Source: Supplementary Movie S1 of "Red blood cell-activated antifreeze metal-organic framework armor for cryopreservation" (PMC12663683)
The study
The authors make zinc/imidazole-2-formaldehyde MOF particles, combine them with sheep red blood cells (RBCs), and test the mixtures in freezing and thawing.

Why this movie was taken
It accompanies measurements of how two particle preparations interact with RBCs. Left panel, labelled MOFWA+RBC: particles synthesized in pure water (about 0.5 µm across by electron microscopy). Right panel, labelled MOFSA+RBC: particles synthesized in saline (mostly 2–3 µm, with some smaller ones of 100–300 nm). Both panels show RBCs and MOF particles in greyscale optical microscopy. No stain or fluorescent marker is mentioned, so grey levels do not report a specific molecule. Time interval, playback speed, time since mixing and scale are not given; no clock or scale bar is seen in the frames provided.

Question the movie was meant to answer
How do the particles and RBCs behave relative to each other in each mixture, and do the two preparations differ?

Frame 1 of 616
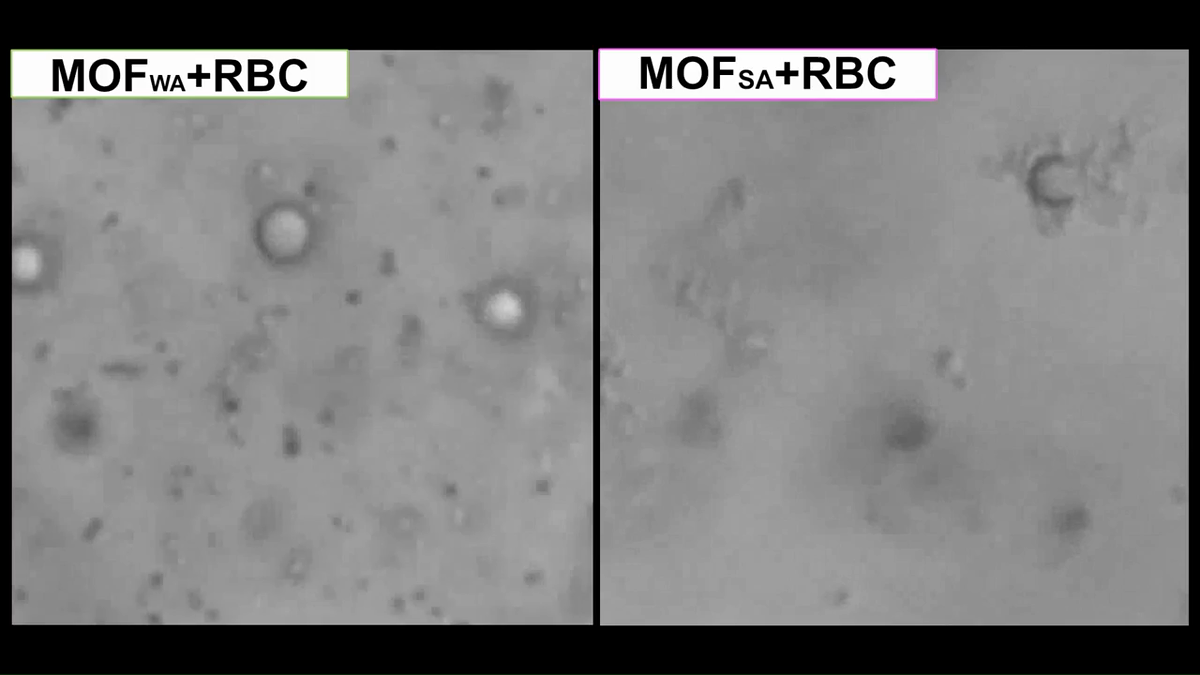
Sheep red blood cells are small, haemoglobin-filled discs, about 4–5 µm across in other work [PMC5057034]. A spectrin skeleton supports their membrane, and sialic acid is the main source of their negative surface charge [PMC12047439], which normally keeps cells apart. Zinc–imidazole particles could stick to this surface through charge, zinc coordination or the linker's aldehydes, while salt, by screening charge, could make particles clump together. For cryopreservation this matters because contact decides whether particles act at the membrane or only in the surrounding fluid. The movie tests whether particles and cells stay together or move independently.

In the water-made mixture, most particles are dispersed: many small specks, some paired or in short chains, lie scattered between a few round bodies that are probably red cells. Their bright centres and dark rims come from refraction and focus, so they do not reveal haemoglobin content or cell health. Most specks lie clear of the cells, though a few sit close to a rim.

In the saline-made mixture, irregular granular material, probably clustered particles, surrounds a crescent-edged body that is probably a red cell, and there are fewer isolated specks. Across the field, similar granules form a winding chain several cell widths long with no clear cell among them, though a blurred dark body lies near its end. Saline-made particles may therefore clump without a cell to gather them. Other blurred bodies in both mixtures are probably cells or clumps at other depths. One frame cannot separate adhesion from chance overlap; shared motion would be stronger evidence.

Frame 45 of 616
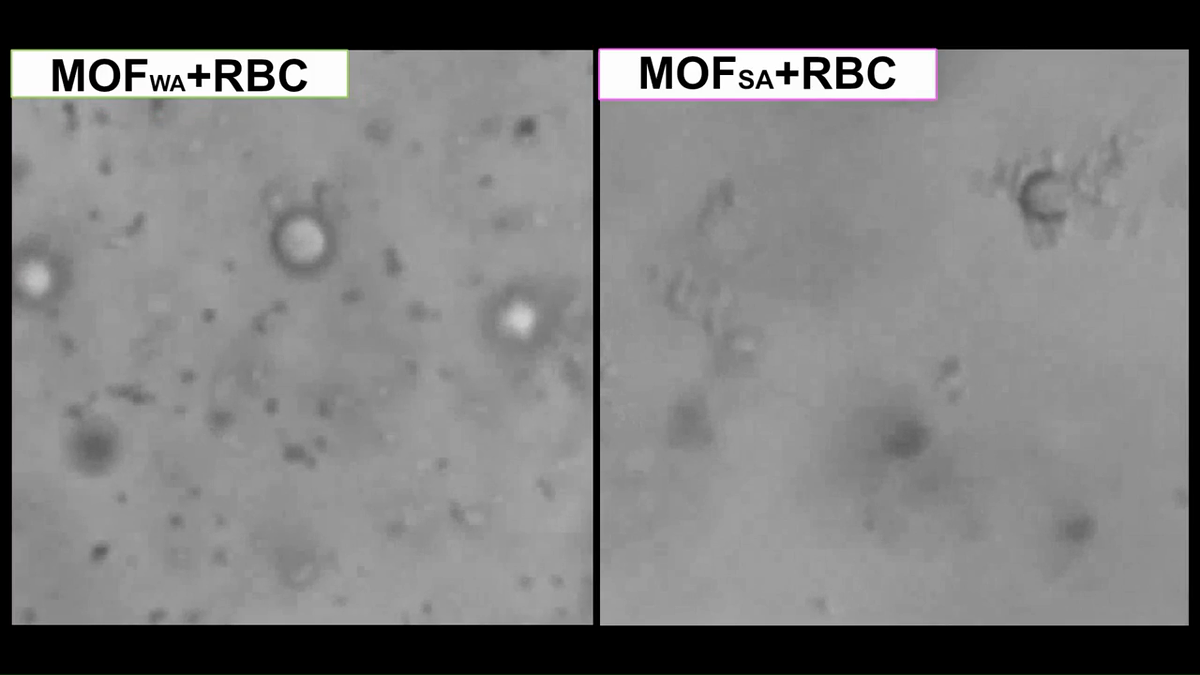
In the water-made mixture, most particles still move independently of the cells. The round bodies, probably red cells, drift together in nearly the same direction, as expected for passive cells carried by slow flow, while the small particles between them reshuffle. Thermal jostling probably adds to this, since it moves half-micrometre particles more than whole cells. A row of specks lines up and then separates, suggesting loose association or chance overlap, although one short chain stays together. A few specks remain near the central cell's rim, so some contact is possible.

In the saline-made mixture, the crescent-edged body and most of its surrounding granules shift as a unit and largely keep their arrangement. Other bodies in that field move less or along slightly different paths. This strengthens the case that clustered particles are attached to the probable cell, but local flow could also carry neighbours together. The frames do not show which bond would hold them. Neither mixture shows a clear new attachment or cell rupture.

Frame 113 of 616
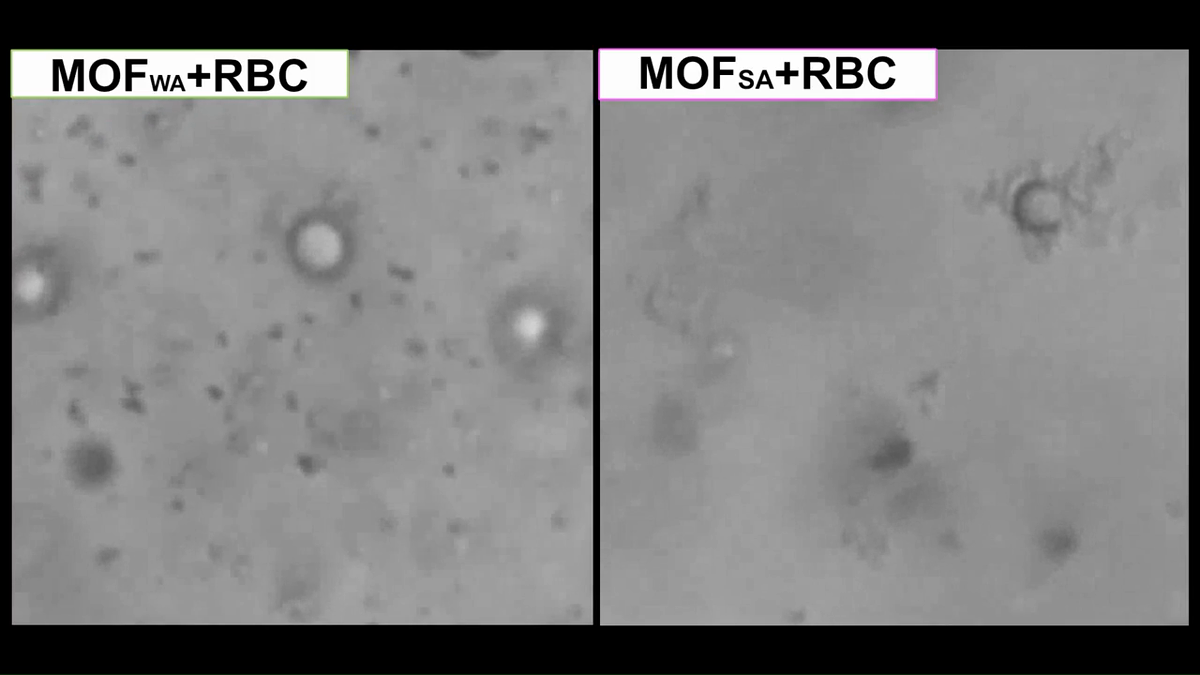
In the water-made mixture, particles still travel largely independently of the probable red cells. The small particles change neighbours between cells that shift only slightly. The cells' sideways shifts now differ, so the shared drift noted earlier was only part of their motion. Some small particle groups persist: a loose row near the dark, defocused body shortens into a compact cluster, and another elongated group does the same. Tumbling into an end-on view or real compaction could explain this. Faint specks stay near the central cell's upper rim as it moves, so a few may be loosely attached.

In the saline-made mixture, the granules still hold their branched arrangement around the probable cell, without the reshuffling seen in the other mixture. Most bodies there drift in a similar direction, so shared motion alone is weak evidence, but this assembly moves less than several others while staying intact, which favours attachment. Its rim looks more complete, probably from a change in focus or tilt. No new attachment or rupture is evident.

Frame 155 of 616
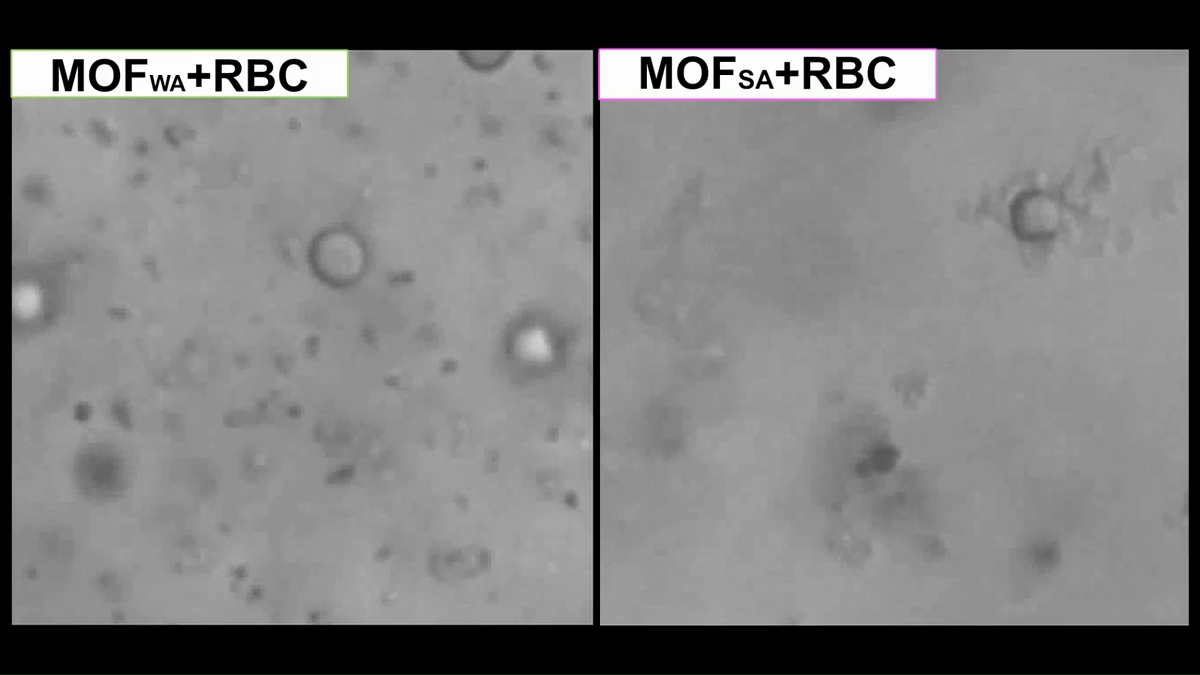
In the water-made mixture, most particles still move separately from the probable red cells, changing neighbours as the cells drift slowly. The central cell abruptly loses its bright centre and becomes a thin-rimmed grey disc, then partly brightens again. This is not evidence of haemoglobin loss: the neighbouring cell and many particles change appearance at the same moment, as a shift in focal plane would produce. The new focus also shows specks at the central cell's upper rim, and others beside the neighbouring cell. Those at the central cell stay near it as it moves, so a minority may be weakly attached, though depth overlap remains possible.

In the saline-made mixture, the branched granules keep their places around the probable cell as both shift slightly, still favouring a cohesive, attached cluster. Below it, a dark body now resolves into a few lobes, probably already-joined particles or cells seen in better focus rather than new clumping.

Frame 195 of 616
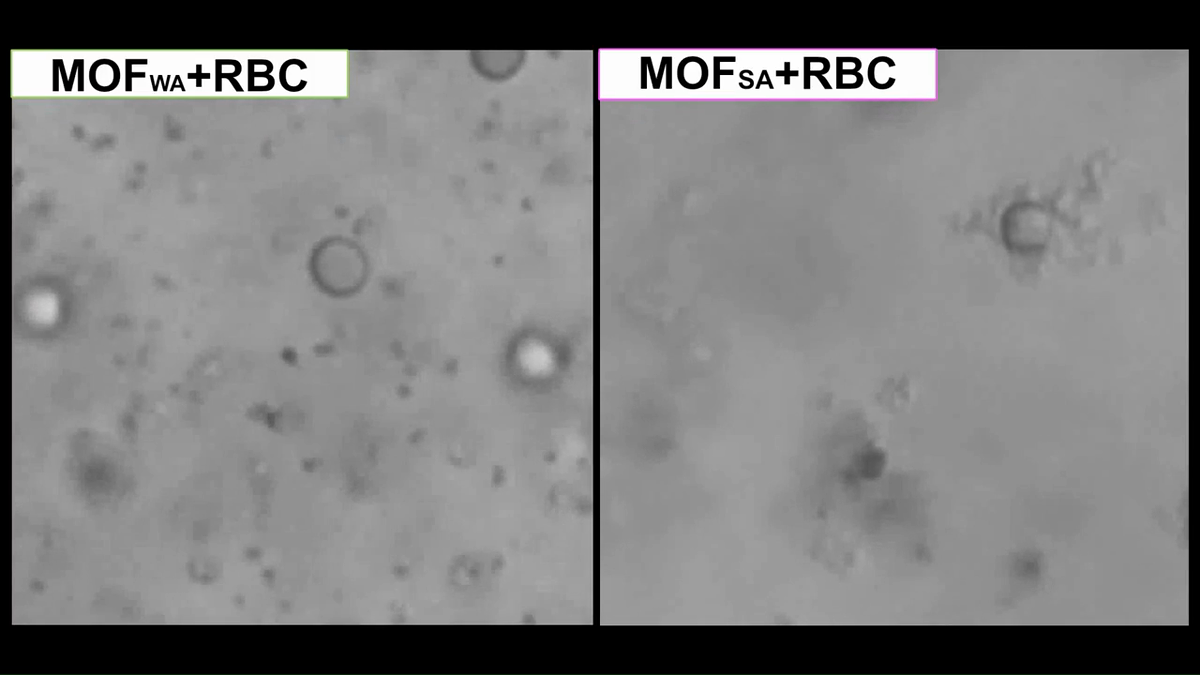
In the water-made mixture, particles still pass the probable red cells rather than accumulate on them. The central cell moves only slightly, but its neighbours turn over: two distinct specks now lie just beyond its upper rim, with fluid between, while the faint ones beside it have shifted. This weakens the earlier suggestion that specks there are attached. One small particle drifts up to the dark, defocused body, then blurs into a lobe at its edge. It may have made contact, or it may just be passing at another depth. The elongated particle group stays together but shortens again, so some particles probably do bind one another, with tumbling changing the outline.

In the saline-made mixture, the probable cell and its branched granules move together and keep their arrangement, but the lobed body below moves almost as far in a similar direction. Slow flow alone could therefore explain this interval, and it adds little proof of attachment. The small fragment above that body, by contrast, goes mostly sideways. The granular chain across the field blurs and nearly disappears, probably by leaving the focal plane rather than by dispersing, since other bodies sharpen as it fades. The lobed body looks more compact, probably through rotation or focus.

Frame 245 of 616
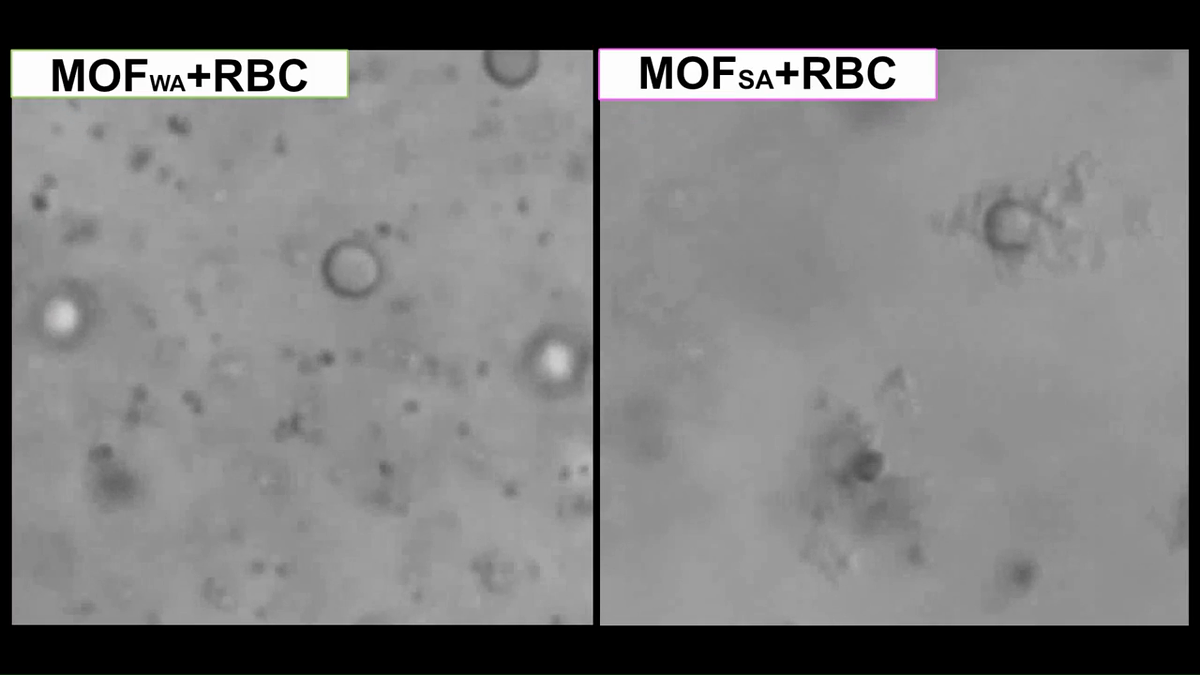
In the saline-made mixture, the probable red cell and its granules are behaving as one mechanical unit. They shift sideways together by about a third of the cell's width, with the side and upper branches keeping their places. The lobed body below goes only about a third as far, and the small fragment above it moves mostly upward instead. This is better evidence for adhesion than earlier shared drift, though the bond remains unknown. In the lower assembly, the dark lobe becomes rounder with a slightly paler patch; at about half the cell's width, it would fit one of the 2–3 µm saline-made particles turning or coming into focus. A faint, rounded outline nearly as wide as the probable cell begins to show beside it, and this could be a second red cell among particles.

In the water-made mixture, the cells drift together, and particles mostly pass them. One speck comes close to the central cell's upper rim, seems to touch it, then moves away, supporting brief proximity rather than firm binding. The lobe beside the dark, defocused body is an exception: it resolves into small specks and travels with that body, making contact more plausible. The elongated particle group stays together but becomes more branched, consistent with a tumbling cluster of joined particles.

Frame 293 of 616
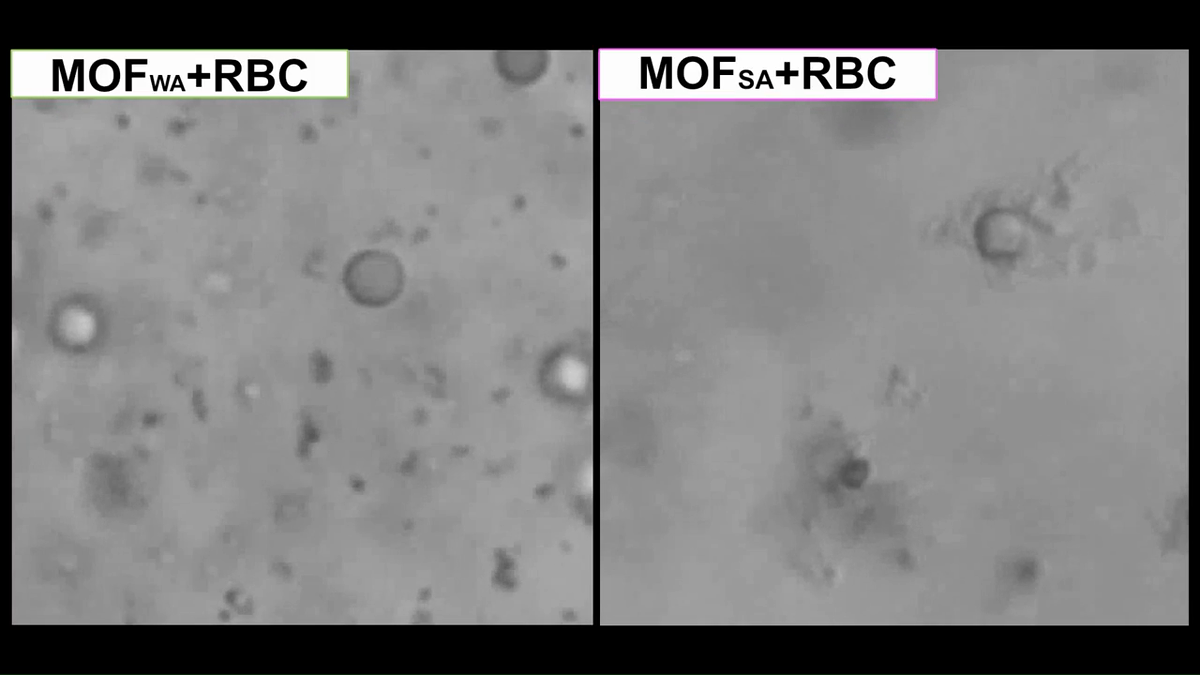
In the water-made mixture, particles stick to one another more readily than to the probable red cells. A horizontal row below the central cell contracts and then stands upright, and the branched group beneath it turns similarly while staying joined, as expected of small clusters tumbling in fluid. The cells drift together by about a third of a cell width, with these clusters moving a similar way, so slow flow probably carries them all. The central cell abruptly turns uniformly grey, together with the cell above it, again probably from refocusing. Fluid still separates its rim from the nearest specks. The lobe beside the dark, defocused body is no longer distinct, so contact there remains unproven.

In the saline-made mixture, the probable cell and its branches still move as one. The lower assembly now drifts similarly, so this movement adds little proof of adhesion. A small fragment above that assembly does not follow it, suggesting it is loose. Within the assembly, the dark lobe looks much as before and the faint rounded outline stays beside it. The two keep their arrangement as they drift, so a second cell held among particles remains possible.

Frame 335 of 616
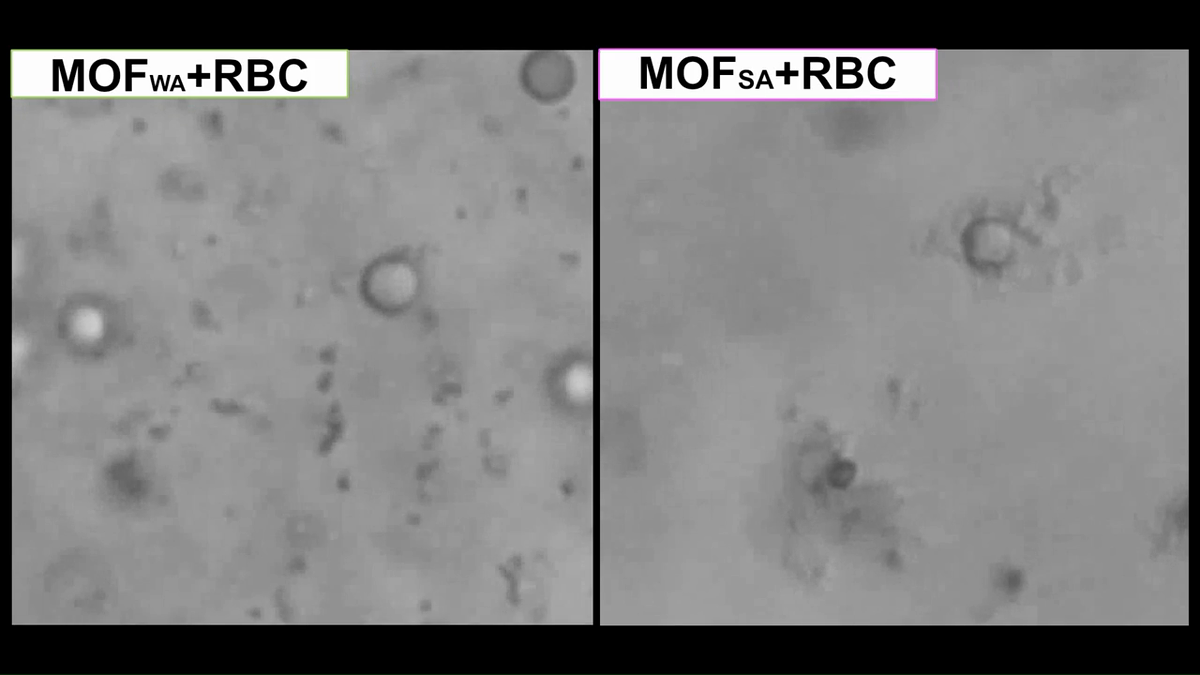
In the water-made mixture, some particle–particle associations are loose while others hold. The compact group below the central cell separates into two bodies with a clear gap that persists, so its parts were either weakly joined or merely overlapping. The larger branched group beneath stays together while bending and turning, and a short rod of particles nearby swings from upright to nearly horizontal, as Brownian rotation of a joined chain would produce. The central cell drifts by about a third of its width and keeps its round outline. Its bright centre returns gradually, probably through defocus. Faint specks pass near its rim without building a coat.

In the saline-made mixture, the probable cell and its branched granules again shift together, keeping their arrangement. The lower assembly drifts sideways by a similar amount, so this adds stability rather than fresh proof of adhesion. The small fragment above that assembly still does not follow: it slides downward while the others go sideways, and it opens into an upright rod and a fainter separate piece. It therefore remains the best example here of loose material, and its wandering shows how freely unattached particles can move beside the cell's steady branches. No cell rupture is evident.

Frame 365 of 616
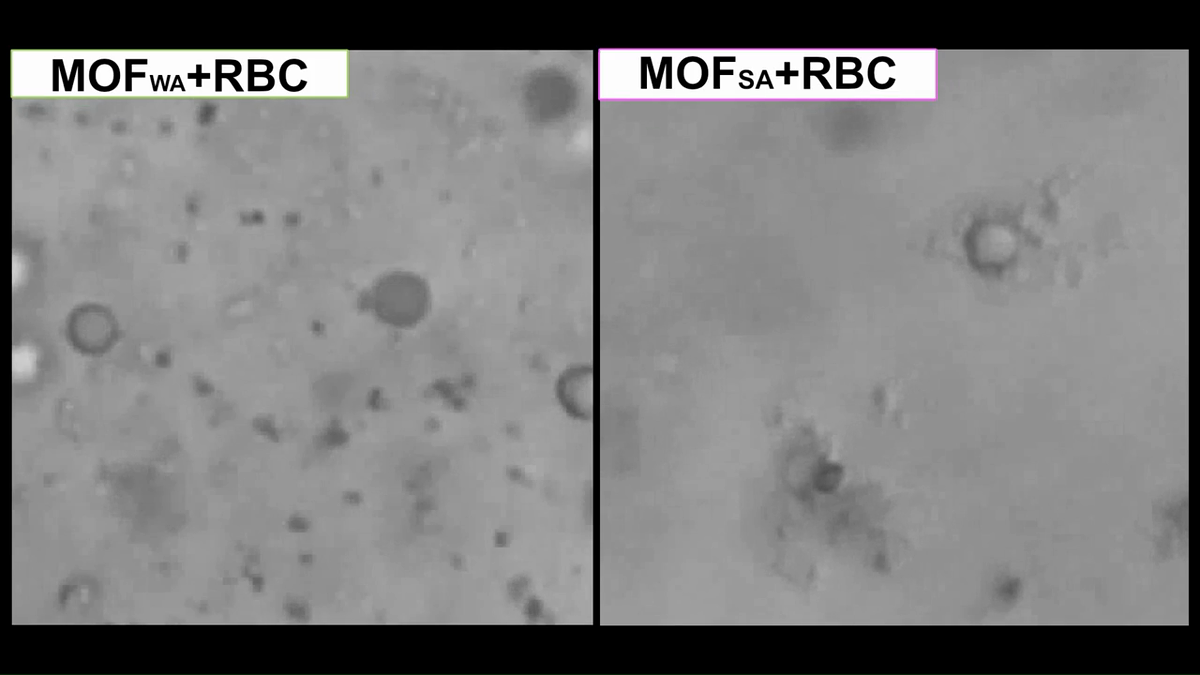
In the water-made mixture, a red cell now has its clearest candidates for particle contact. A small, faint cluster beside the central cell, separated from it at first by a narrow gap, is next seen as a short projection from the rim and then as a lobe touching it as the cell drifts slightly. It is probably a particle or small cluster, though overlap in depth could look the same, and it must stay with the cell to count as attached. A second, briefer candidate darkens the cell's upper rim, shrinks to a small knob there and is gone by the end. The cell turns evenly grey at the step when the projection appears, and neighbours also lose their bright centres, so refocusing may have exposed part of the contact. Most particles remain clear of the cells. Below, the two bodies that had parted come together again in a curved string, and the branched group bends and becomes compact, consistent with continued tumbling.

In the saline-made mixture, the probable cell and its branches barely move and keep their arrangement, while the lower assembly and small fragment shift sideways by about a quarter of the cell's width. That difference modestly favours attachment within the cell's cluster.

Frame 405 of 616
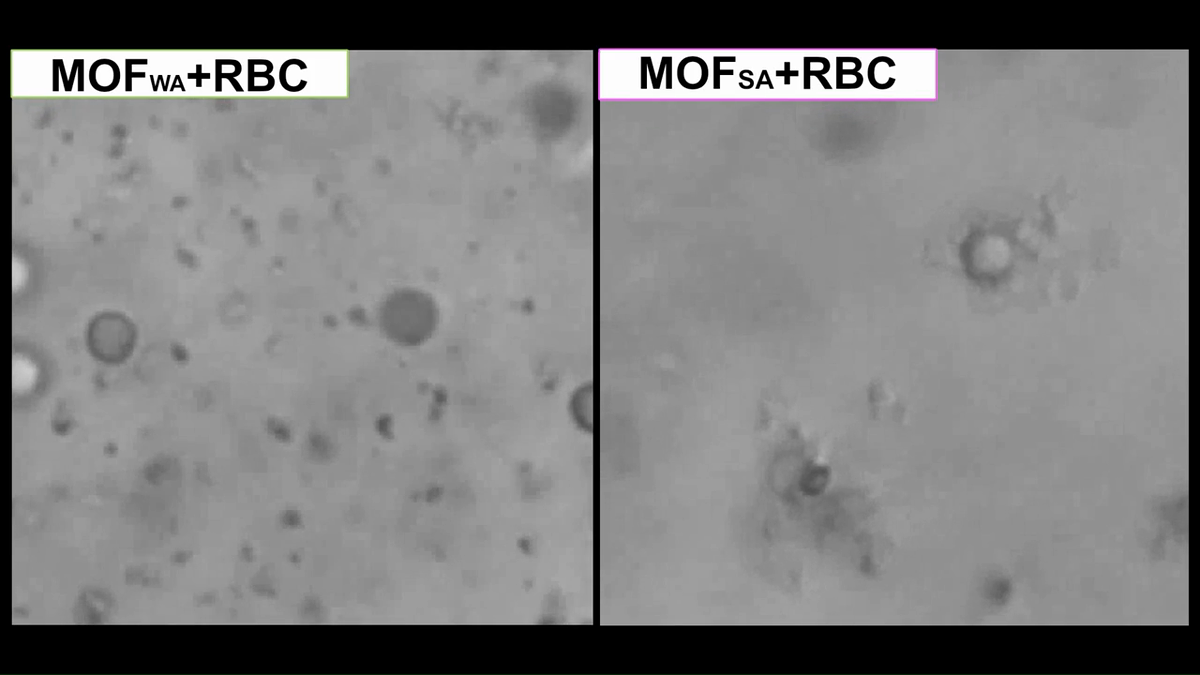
In the water-made mixture, the red cell's best candidate for particle contact lets go. The lobe beside the central cell stays at its rim briefly, then becomes a separate speck with a narrow strip of fluid between them, and the gap remains as the cell drifts downward. It therefore fails the test set in the last note: it was probably a particle or small cluster that was weakly held or merely overlapping in depth, and a membrane protrusion is now less likely. A second speck has come alongside it without reaching the cell. The neighbouring cell moves mostly sideways, so drift is not uniform. Below, one small particle group stretches into a row and becomes compact again, consistent with tumbling.

In the saline-made mixture, the probable cell and its branches shift slightly downward together, while the lower assembly moves mostly sideways. These different paths add modest support for attachment within the cell's cluster, whereas contact in the water-made mixture looks rare and short-lived.

